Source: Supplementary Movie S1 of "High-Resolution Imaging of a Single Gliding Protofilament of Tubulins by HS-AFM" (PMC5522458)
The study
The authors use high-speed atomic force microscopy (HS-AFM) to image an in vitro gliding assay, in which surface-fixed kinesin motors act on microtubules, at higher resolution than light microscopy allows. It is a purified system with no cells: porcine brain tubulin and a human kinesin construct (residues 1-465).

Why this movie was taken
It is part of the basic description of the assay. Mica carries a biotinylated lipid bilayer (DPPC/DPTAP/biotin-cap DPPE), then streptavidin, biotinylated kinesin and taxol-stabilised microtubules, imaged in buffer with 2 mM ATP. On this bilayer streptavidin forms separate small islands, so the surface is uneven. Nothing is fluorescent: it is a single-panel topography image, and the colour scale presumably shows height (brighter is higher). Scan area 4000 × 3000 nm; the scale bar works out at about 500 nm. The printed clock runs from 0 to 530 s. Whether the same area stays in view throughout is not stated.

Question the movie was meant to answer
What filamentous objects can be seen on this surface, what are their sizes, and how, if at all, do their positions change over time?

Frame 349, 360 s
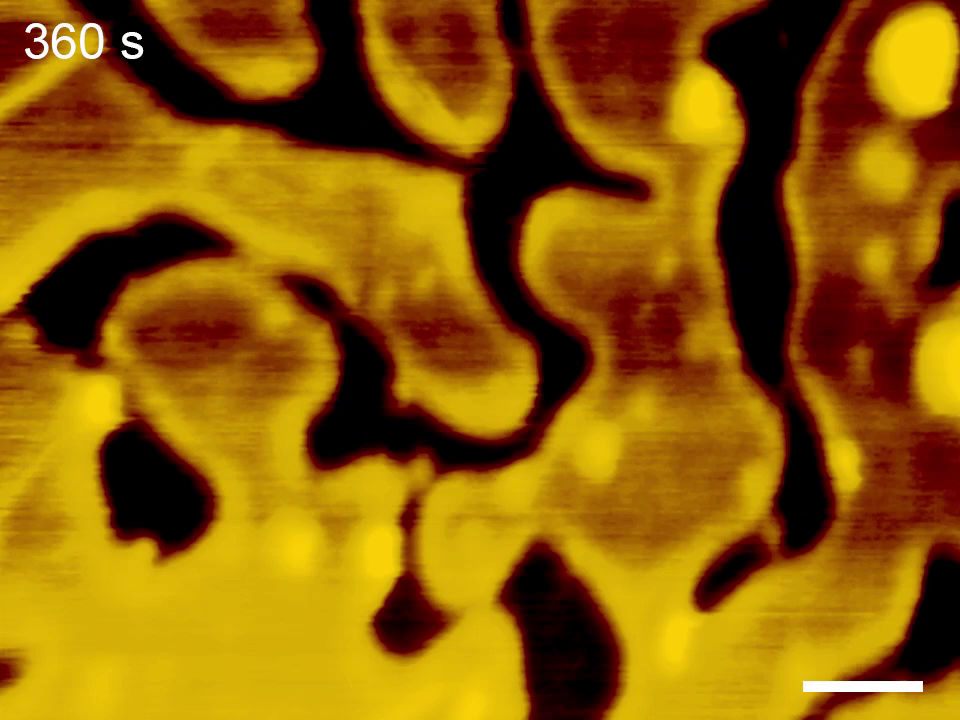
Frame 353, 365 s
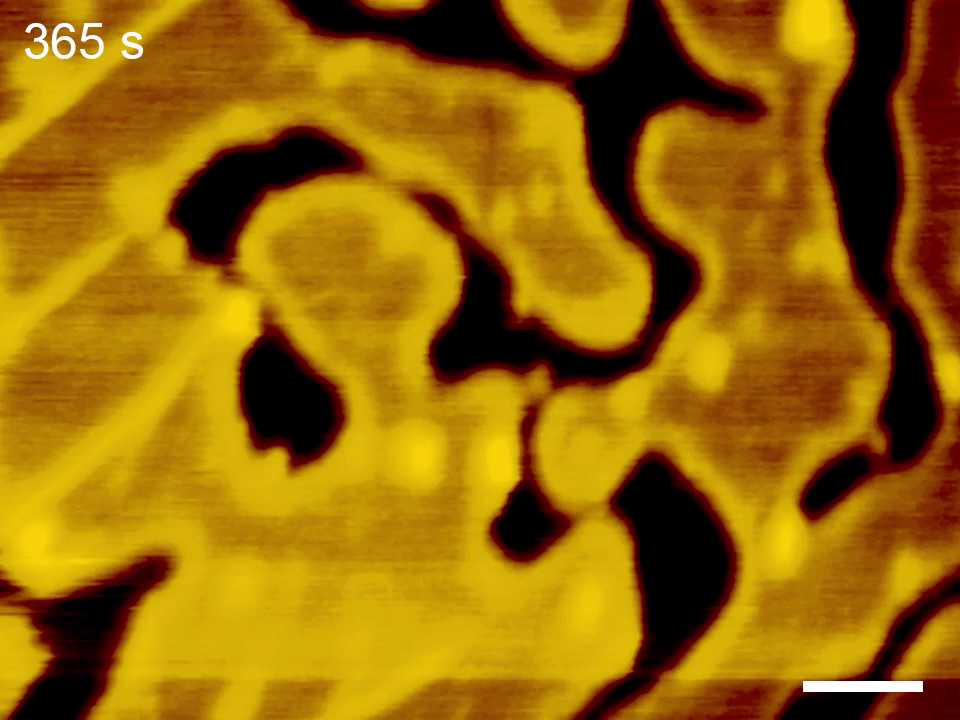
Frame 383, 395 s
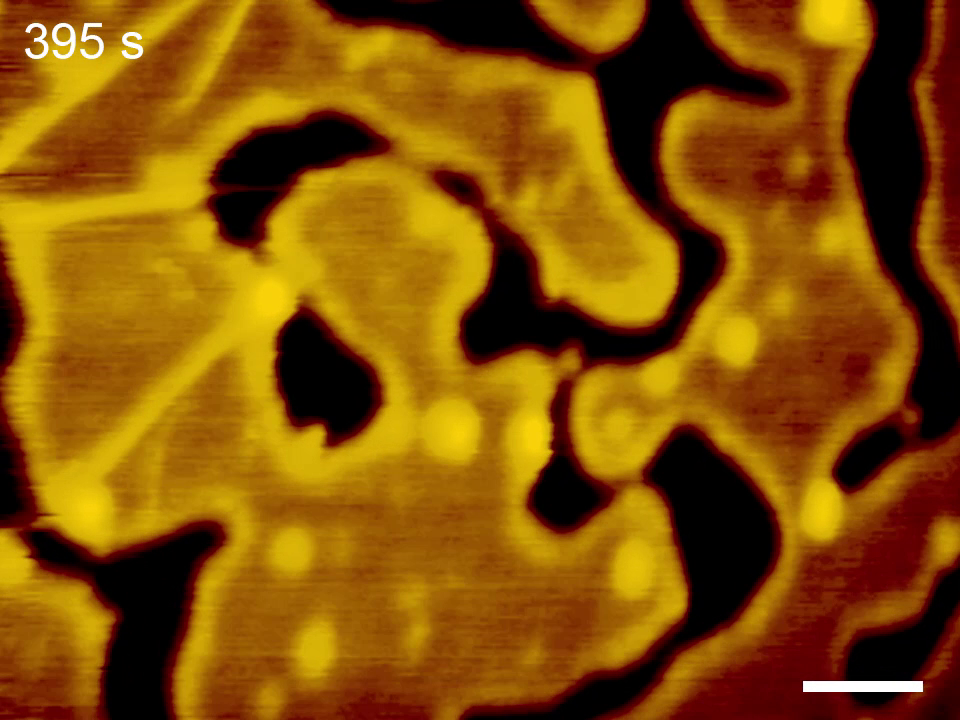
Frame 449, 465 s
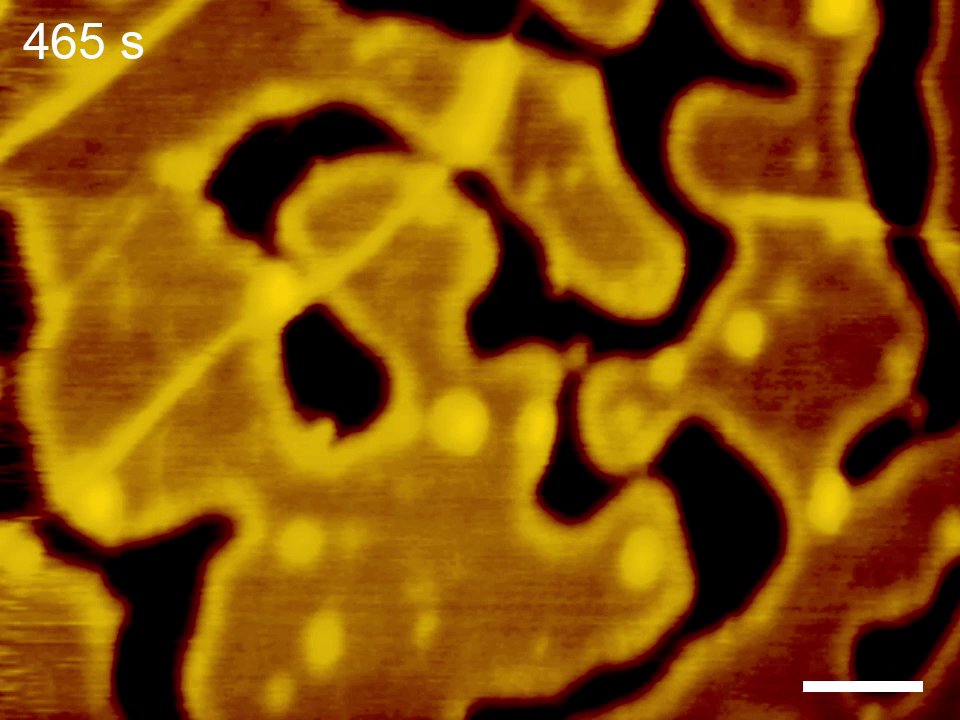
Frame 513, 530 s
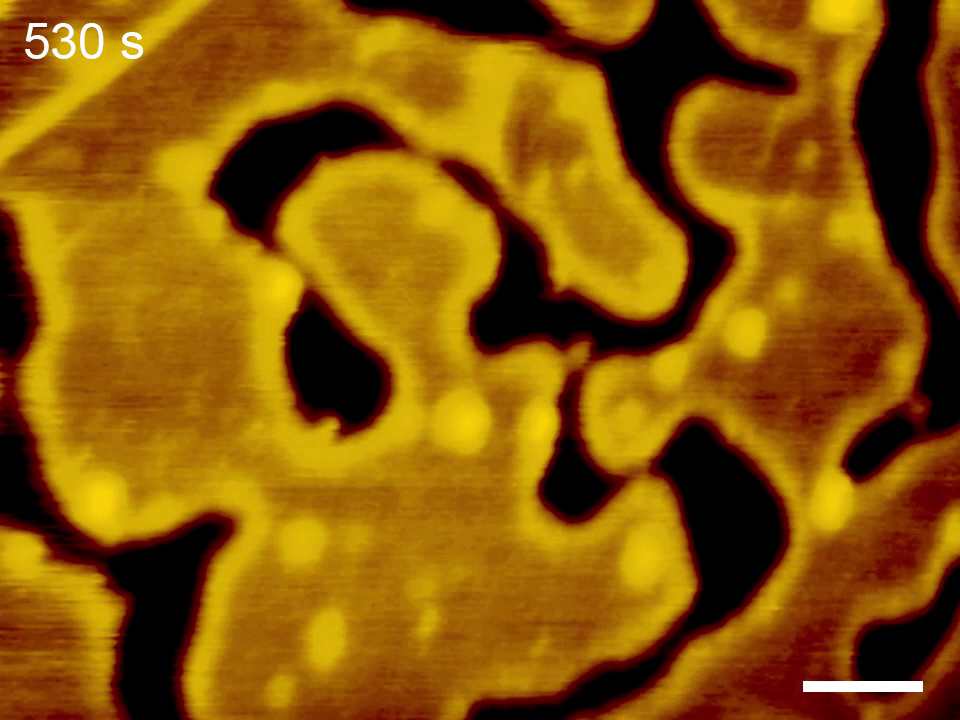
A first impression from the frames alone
A gliding filament forks as its front turns, and two thinner strands then lie on its path. Frames: around 445-450 s the front bends past the mound beside the hole, the main tip takes a new line and a fainter branch stays behind. By 460 s two thin, nearly parallel strands lie on the path, and they are almost gone by 470 s. Inference: motors pulling different protofilaments along diverging lines could shear the lattice at the turn. Splitting by kinesin has been reported before (cited in the notes). The possibly new part is that the split coincides with a change of front direction. Two filaments running together and then parting, or peeling by the probe, are not excluded.

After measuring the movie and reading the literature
Microtubule tip frays, then turns: already published
A slowed, motor-driven microtubule sends out thin strands from its front before the thick part takes a new heading; the event is real, but it is the very one the paper shows in Figure 4a and Movie S4.

No control without ATP or with varied scan force exists here, so what drives the splitting is untested; what follows is about what is seen and in what order.

The first reader saw a gliding microtubule fork as it turned, leaving two thin strands, and suggested that turning shears the lattice. The fork is real, in one event. Frames 430-454 hold only about five independent scans, but the field is stable to 0.3 pixel. At 445 s the front leans left as a thin branch; at 450 s the thick front lies on another line; at 460-465 s two thin strands remain. Each exceeds all 18 matched null segments on the same island.

Two details change the story. A third strand, vertical and thin, appears at 425 s, about 20 s before the new heading. The tip had already slowed, covering about 50 nm between 400 and 415 s against about 80 nm/s later. The order is therefore slow-down, strand, new heading, which argues against the turn as the start of the split. And only the strand on the main path is gone by 470 s; the left one persists to 525 s.

The best explanation, about 75%, is a frayed leading end from which motors drew thin strands while the thick part was held up. In this field 2 of 3 fronts show a thin strand before a new heading, the second being only a candidate. But shedding is not enough to cause a turn: the third front shows a strand without a clear turn, and the parent in Movie S5 sheds without a marked turn. Free strands that merely parted, and peeling by the probe, remain possible; the vertical strand's origin is hidden. The trunk's abrupt loss between 455 and 460 s fits its measured speed poorly and is unexplained.

None of this is new as a finding. Movie S4 is a crop of this event (match 0.985), Figure 4a shows it with the vertical strand labelled PF, Figure S8 shows a tapered end, and the text says that microtubules pause, split and change direction. An earlier fluorescence study reported splitting from frayed leading ends, with the leading bundle steering the microtubule (PMC5175155).

One detail I did not find in the paper: a second microtubule lies across the route and leaves just before the thick front passes. It is a weak lead. The tip slowed about 200 nm before contact, and in Movie S3 none of two tip meetings with other filaments produced a fork.

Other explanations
1. Separate thin filaments gliding alongside and then parting (about 12%). Against: above the mound the trunk fits one ridge of about 70 nm FWHM. For: free thin strands are described in this preparation, and A is not seen leaving the tip. Not excluded.

2. Probe peeling (about 10% for the initial split). No force control. For the late loss it is more plausible: a tail moving about 70-80 nm/s should only have reached the mound by 460 s, yet the lower path then holds only 1-5 nm. Detachment, break-up, sweeping or faster gliding are all open.

3. Scan or levelling artefact (about 3%). A background step lies at y about 192, but strands persist over several scans, are away from that row, and exceed the nulls. Strand A and the second event's upward strand are near the slow-scan axis, a caution.

4. The turn starts the split (first reader's cause): low, contradicted by timing in 1 of 1 main event.

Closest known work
PMC5522458 (opened: text, Methods, Figs 1, 3, 4, S8): the same event and the same link between splitting and turning. Left over: small details only (timing of A, persistence of B, a second candidate fork).

PMC5175155, VanDelinder 2016 (opened at passages): nearest other paper. Surface kinesin-1 splits MTs from a frayed leading end held by separate motors; a curved leading bundle steers the MT until it breaks off. Same: fraying, lengthwise splitting, effect on heading. Differs: fluorescence, bundles of about half the MT, curled.

PMC9719553 (opened at passages): over 95% of breaks in a gliding assay follow pinning of the leading tip. Same: a held tip is damaged. Differs: breaks, not lengthwise strands.

PMC13159159 (abstract opening only): kinesin-driven buckling damages the lattice.

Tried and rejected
Matching S4 at scale 0.4 gave NCC about 0.6 pinned to an edge; a scale search gave 0.36 and 0.985. A check returned no output and is unused. Gaussian fits on null lines strayed to -5 nm, so a ridge measure with 18 nulls was run instead. Adding branch heights to the parent was rejected: a background step and tip broadening make it meaningless. The lower diagonal control transect missed its filament. In a check the upward-strand transect read 2.2 at 385 s, before the second front arrived, and turned negative from 430 s when a thick filament arrived there, so that second event is only a candidate.

